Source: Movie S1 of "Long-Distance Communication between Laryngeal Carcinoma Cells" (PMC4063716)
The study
The authors grow primary cells from a human laryngeal squamous cell carcinoma (tumour sample from one patient, used at passages 5 to 15). They use time-lapse imaging, staining, patch-clamp and dye injection to study thin membranous tubes that may link cells lying apart, and ask how such tubes arise and what they carry.

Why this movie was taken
It belongs to the part of the study that describes how living cells extend processes and behave towards remote cells. The cells are untreated as far as stated, and were filmed in culture medium at 37°C and 5% CO2 on an inverted microscope. It is a single grey-scale transmitted-light view, apparently differential interference contrast (the relief-like shading fits, but the caption does not say). There is no fluorescent marker, so brightness does not report any molecule. Scale bar 50 µm. The file has 179 frames; a small clock at lower left is hard to read, and the frame interval and total duration are not stated.

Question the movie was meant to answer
How do the cells' extensions, and any contacts between separate cells, change over time?

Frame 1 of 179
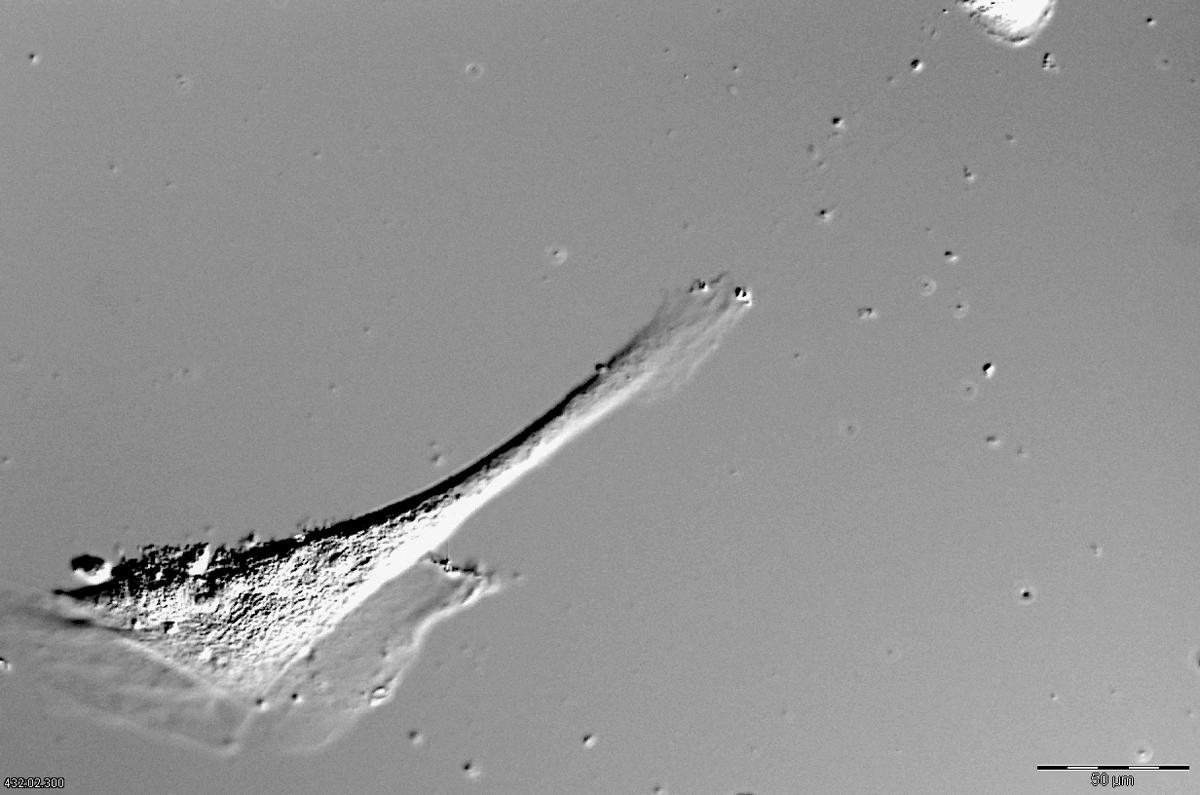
A carcinoma cell has polarised into a thick, organelle-filled body and one long arm, which runs roughly 125 µm across bare substrate and ends in a flattened fan. Carcinoma cells generally push such fans forward by actin polymerisation, anchor them through integrin adhesions and pull on them with myosin II, while microtubules support long arms. A single frame cannot say whether this arm is advancing or is a tail still stuck down as the body moves away, although its splayed, faintly streaked end suggests a spread, adherent tip.

The coarse granularity of the body probably reflects packed vesicles and other organelles. Along its lower flank the cell spreads a thin lamella with a thickened, irregular margin, which suggests ruffling there. Another thin sheet, with faint fibre-like streaks, borders the body at its far end and may belong to a neighbour.

A second cell is just visible beyond the fan, more than 100 µm away, and no bridge to it can be resolved. The arm is many micrometres wide, far thicker than the tunnelling nanotubes described in other cells. The movie can now test whether this arm reaches another cell, and whether a thinner tube is spun out by growth or drawn out as touching cells separate.

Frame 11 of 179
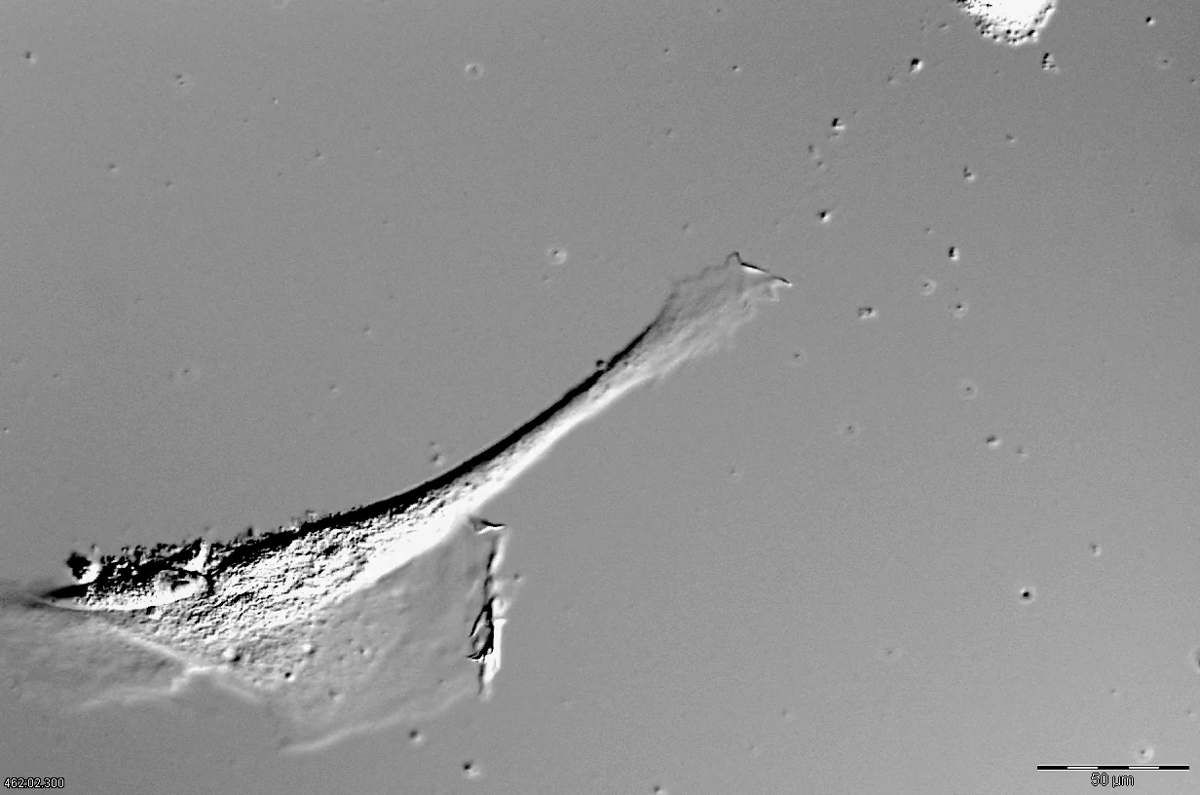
The arm is an advancing protrusion, not a tail being left behind: its fan moves roughly 15 µm outward while the body's far end stays nearly fixed. The tip broadens and then raises a sharp fold, most likely a ruffle where actin pushes the membrane up faster than adhesions hold it down.

The flank lamella grows faster. Its lower corner sweeps about 35 µm forward, turning a slanting margin into a broad front beside the arm's base. Dark folds shift along the margin from one interval to the next, so ruffling is not fixed at one site; local bursts of Arp2/3-driven actin assembly would explain this. Granular cytoplasm also spreads into the lamella's base, and the adjoining thin sheet appears to pull back.

If the clock counts minutes, about 30 have passed, giving the arm about 0.5 µm/min. The tip is still about 100 µm from the second cell, with no visible bridge, and nothing yet shows it is steering toward that cell.

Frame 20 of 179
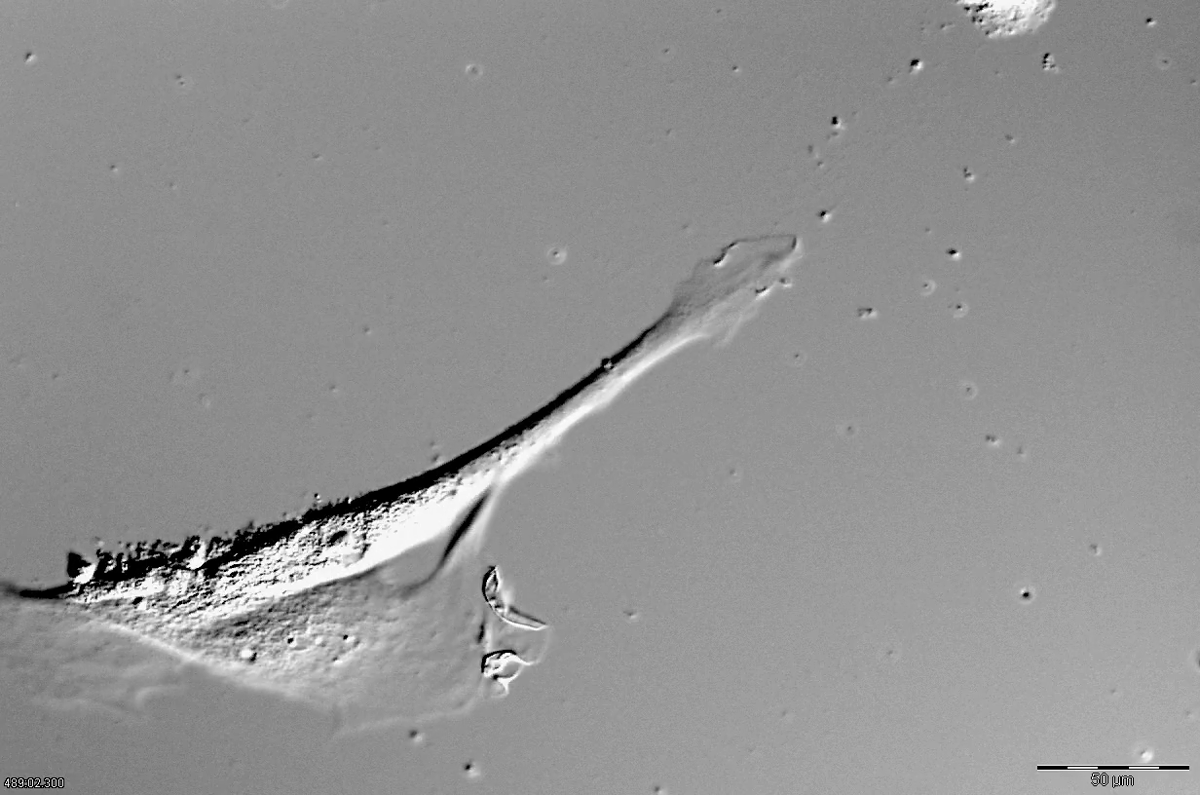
The cell has shifted from spreading to remodelling, and its two protrusions are being pulled apart. The lamella loses its upper front beside the arm, leaving a concave free edge there. Faint streaks converging on the arm's base appear first, then sharpen into a steep, curved step that borders a small smooth patch, roughly 10 µm across, so the sheet is probably thinning beside the arm. Actomyosin bundling and contracting between adhesions would explain this, although passive buckling of the sheet could look similar.

Ruffling moves from the upper front to the lower corner, then gives way to two lobes projecting about 15 µm forward, so protrusion now occurs where the sheet is not being drawn in. The lamella's rear lower margin also pulls in.

The arm narrows, mostly by withdrawal of the fan's lower margin, yet its tip still gains about 10 µm, most of it in one burst midway. That averages 0.4 µm/min by the clock, close to the earlier pace, so thinning of the fan does not stop outgrowth. A gap of roughly 90 µm remains to the second cell, with no visible bridge.

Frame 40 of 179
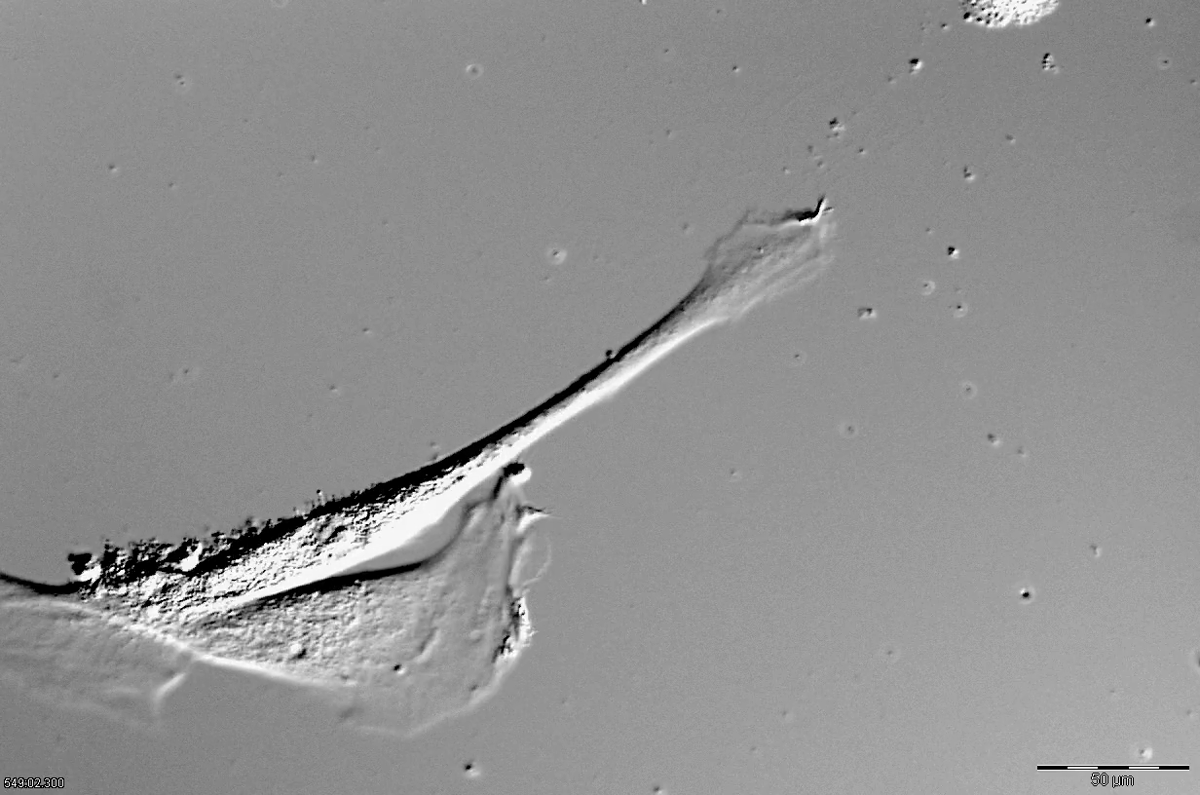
The cell rebuilds part of what it had withdrawn. The concave edge beside the arm's base refills with thin lamella, but the smooth patch next to the arm persists at about its earlier area, and its steep border lengthens back along the body. The pull has therefore eased at the free edge without being undone inside the sheet. The two lobes do not hold as lobes: they crumple into ruffles at the margin, probably because their adhesions did not mature. Ruffling then shifts to the lower corner, runs along most of the front, and ends near the arm's base, so local bursts of protrusion seem to take turns rather than drive steady advance. Streaks roughly parallel to the front suggest actin bundles bracing it.

The arm's tip gains about 15 µm, nearly all in the first six intervals and first as a pointed, scalloped edge; the fan then widens behind it. Over the hour this averages 0.25 µm/min. The gap to the second cell shrinks to roughly 75 µm, still without a visible bridge. The path now points toward that cell, but persistent outgrowth along the arm's axis would look the same.

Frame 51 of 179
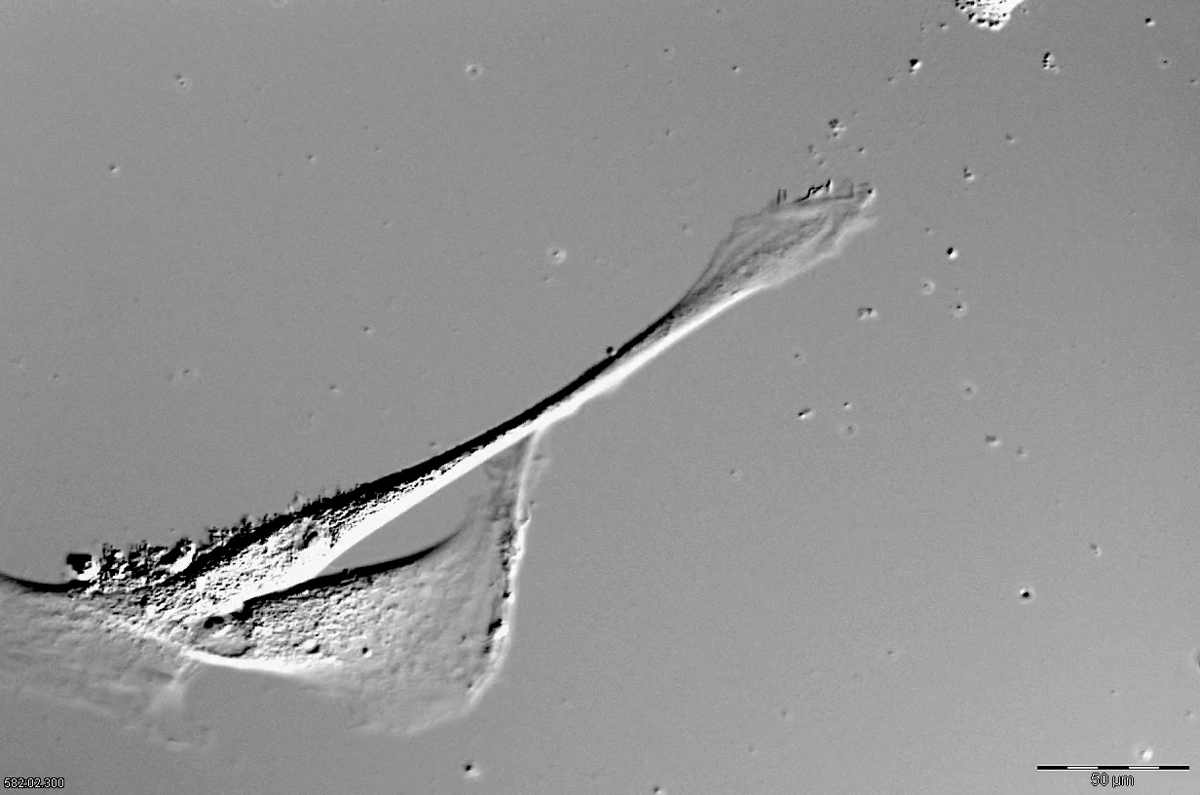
The cell separates its arm and lamella further, so the earlier pull was not spent. The small smooth patch beside the arm opens abruptly along the body, growing about fourfold within some two intervals, into a trough where cytoplasm has thinned to a bare sheet or a hole has formed; this contrast cannot tell which. Granular lamella stays beyond it, joined to the arm by a narrow strut whose junction lies about 10 µm farther out. Tension between arm and lamella is a probable cause.

Ruffles shift down the front, flare near the lower corner, then subside into a taut, thickened rim with no net advance. This suggests contractile edge bundles now restrain protrusion. A brief ruffle also travels outward along the arm's opposite flank.

The tip gains roughly 15 µm, then stalls after its midway surge. At about 0.45 µm/min, the arm has regained its early pace. The gap is about 65 µm, still without a visible bridge.

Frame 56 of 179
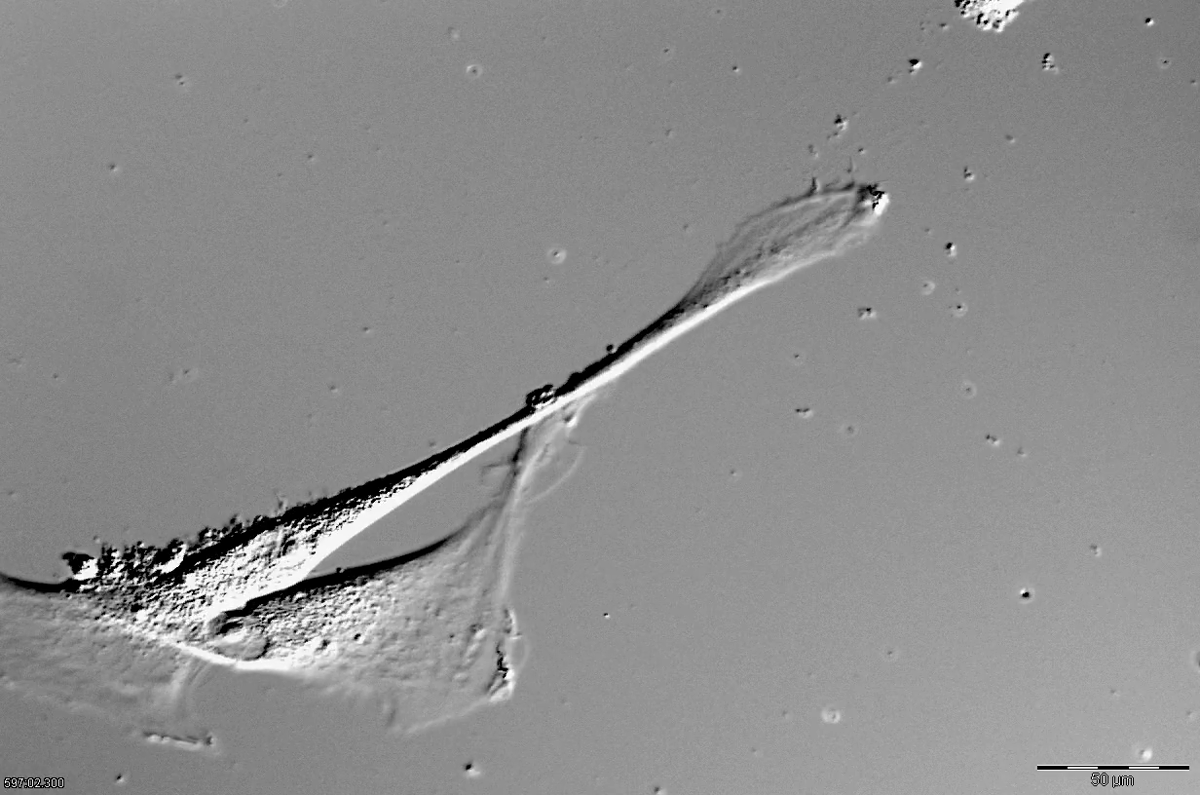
The cell has opened a new site of protrusion partway along the arm, where the strut joins it, so leading-edge activity is not confined to the tip. Within one recorded interval, thin sheets push out up to about 10 µm from both flanks. The one on the side away from the lamella folds back and compacts into a ruffle on the arm, while another thin sheet spreads on the strut side. Rapid actin assembly that outruns adhesion would fit; perhaps Rac is locally active there.

The strut narrows, then regains thin sheet. The trough stays open with smooth, inward-curving edges and a featureless floor, which favours a real hole under tension, though thin membrane remains possible. The front's thickened rim smooths, then ruffling returns at its lower corner, so restraint there was temporary. The adjoining sheet also ruffles briefly.

The tip gathers its ruffles at its outermost point and gains about 5 µm, but mostly sideways to the second cell. The gap remains about 65 µm, without a visible bridge, which weakens the case for steering.

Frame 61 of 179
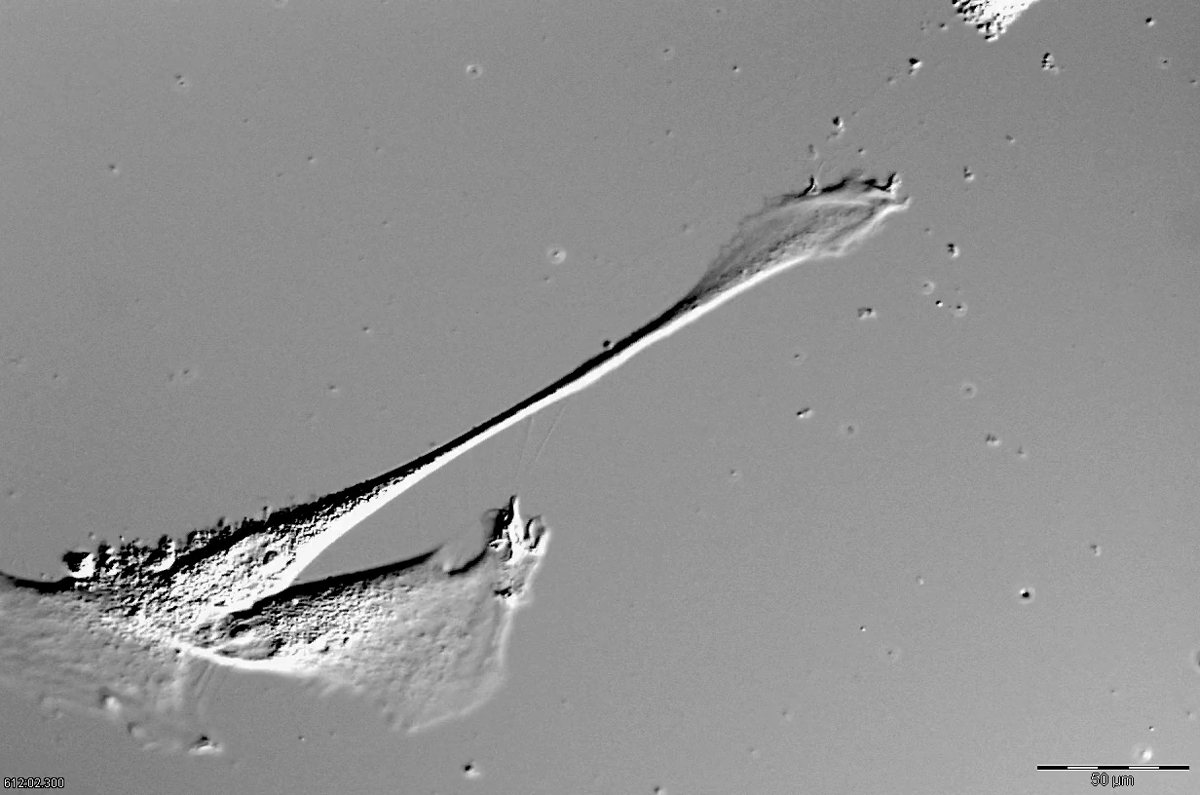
The strut between arm and lamella gives way, and the lamella springs back. Thin sheet first spreads on both sides of the strut and folds into ruffles. Within one recorded interval its upper end then recoils about 25 µm from the arm, far faster than the arm grows, suggesting stored tension and lost adhesion. Bare-looking substrate now opens outward from the trough, supporting a real hole.

Straight, fine threads remain between the arm and the retreating margin. They appear with the separation, so they were probably drawn out like retraction fibres; whether they are hollow or substrate-bound is unclear. Rounded, nucleus-like outlines in both the arm's body and the lamella's base mean my single-cell reading is uncertain: these could be two cells parting, or one binucleate cell.

The freed corner ruffles strongly, then re-extends slightly as ruffling at the lower corner fades. The arm's former junction smooths. Its fan gains about 7 µm, still mostly sideways, leaving over 50 µm to the remote cell without a visible bridge.

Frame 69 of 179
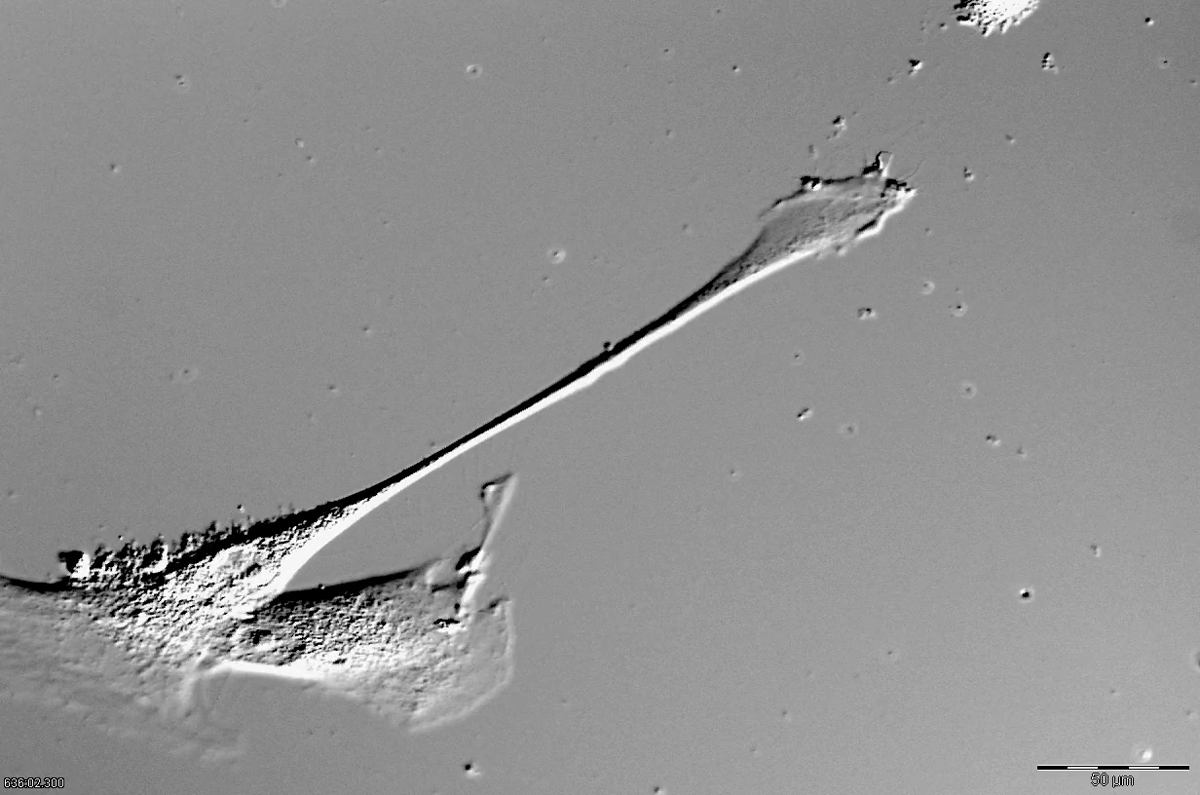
The freed lamella corner tries to regrow toward the arm but fails to rejoin it. It opens a small fan with radial folds, as expected of rapid actin assembly, which becomes a bundle of fine prongs. Within two recorded intervals the prongs reach about 20 µm outward and come within a few micrometres of the arm, so a brief touch cannot be excluded. They then stop, and the fan collapses sideways into a tapering spike with a folded tip, which slips back and ends about 15 µm short of the arm.

Meanwhile the crumpled membrane at its base moves inward and a notch separates it from the front. The spike therefore owes its final slenderness largely to withdrawal around a held tip, probably through actomyosin contraction with adhesion at the end. The threads left by the separation outlast the break by about 20 minutes, running between the regrowing corner and the arm before they fade.

Nucleus-like outlines, one in each body, are now clearer, which strengthens the two-cell or binucleate readings without deciding between them.

The arm's fan ruffles at several points and narrows behind, with only a few micrometres' net gain. The remote cell is still about 50 µm away, with no visible bridge.

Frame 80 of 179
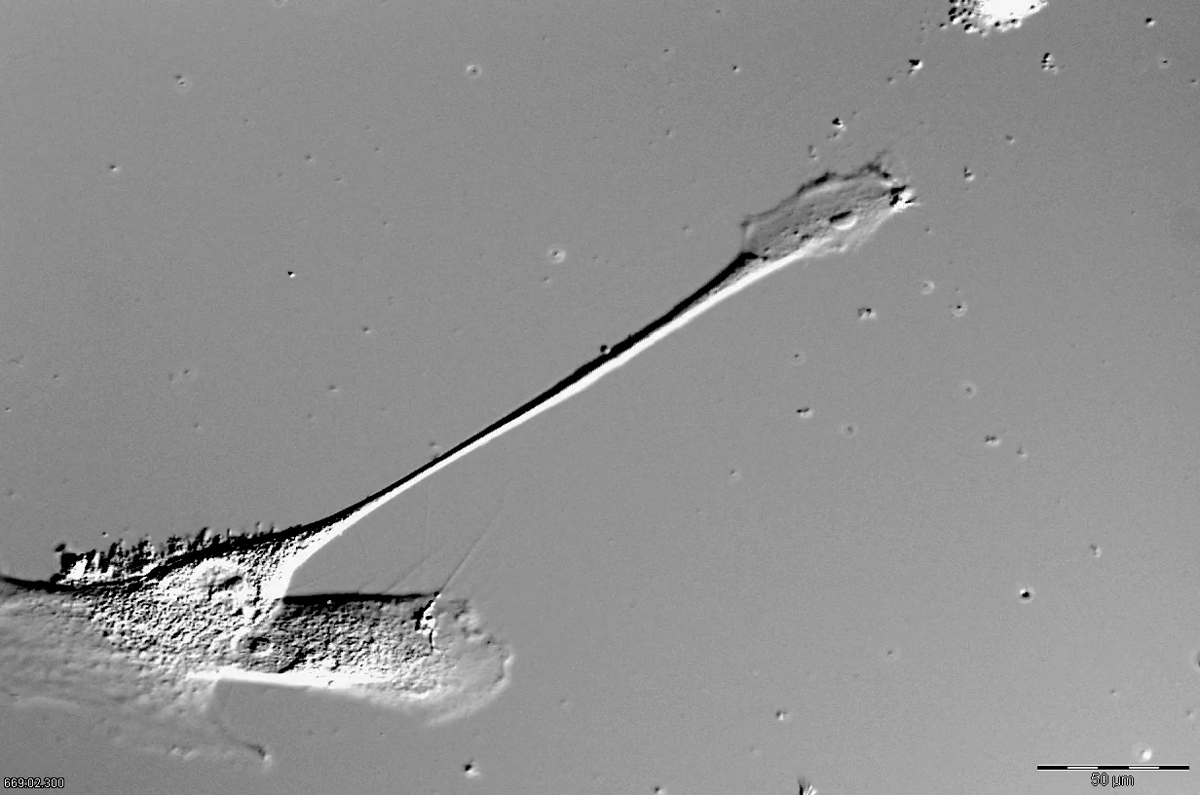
The lamella's corner gives up its spike. The tip first spreads another small fan, moving up to about 10 µm outward along the arm without touching it. The fan then crumples into a folded knob while the shaft thins to a line, and within about two recorded intervals the knob collapses into the lamella. Slow thinning followed by recoil suggests tension overcoming the tip's remaining adhesion. Straight, fine threads mark the path, again resembling retraction fibres; a faint one may reach the arm. Here too, thread-like processes arise by withdrawal, but none clearly joins the two bodies.

The lamella's free edges become straight and taut, probably braced by contractile actin, while its front makes little net advance. Nucleus-like outlines sharpen on either side of a furrow, which favours two abutting cells without proving it.

The arm's fan broadens at its rear but stops advancing. A new oval profile inside could be a macropinosome formed from folded ruffles, or simply a fold. The remote gap persists, with no visible bridge.

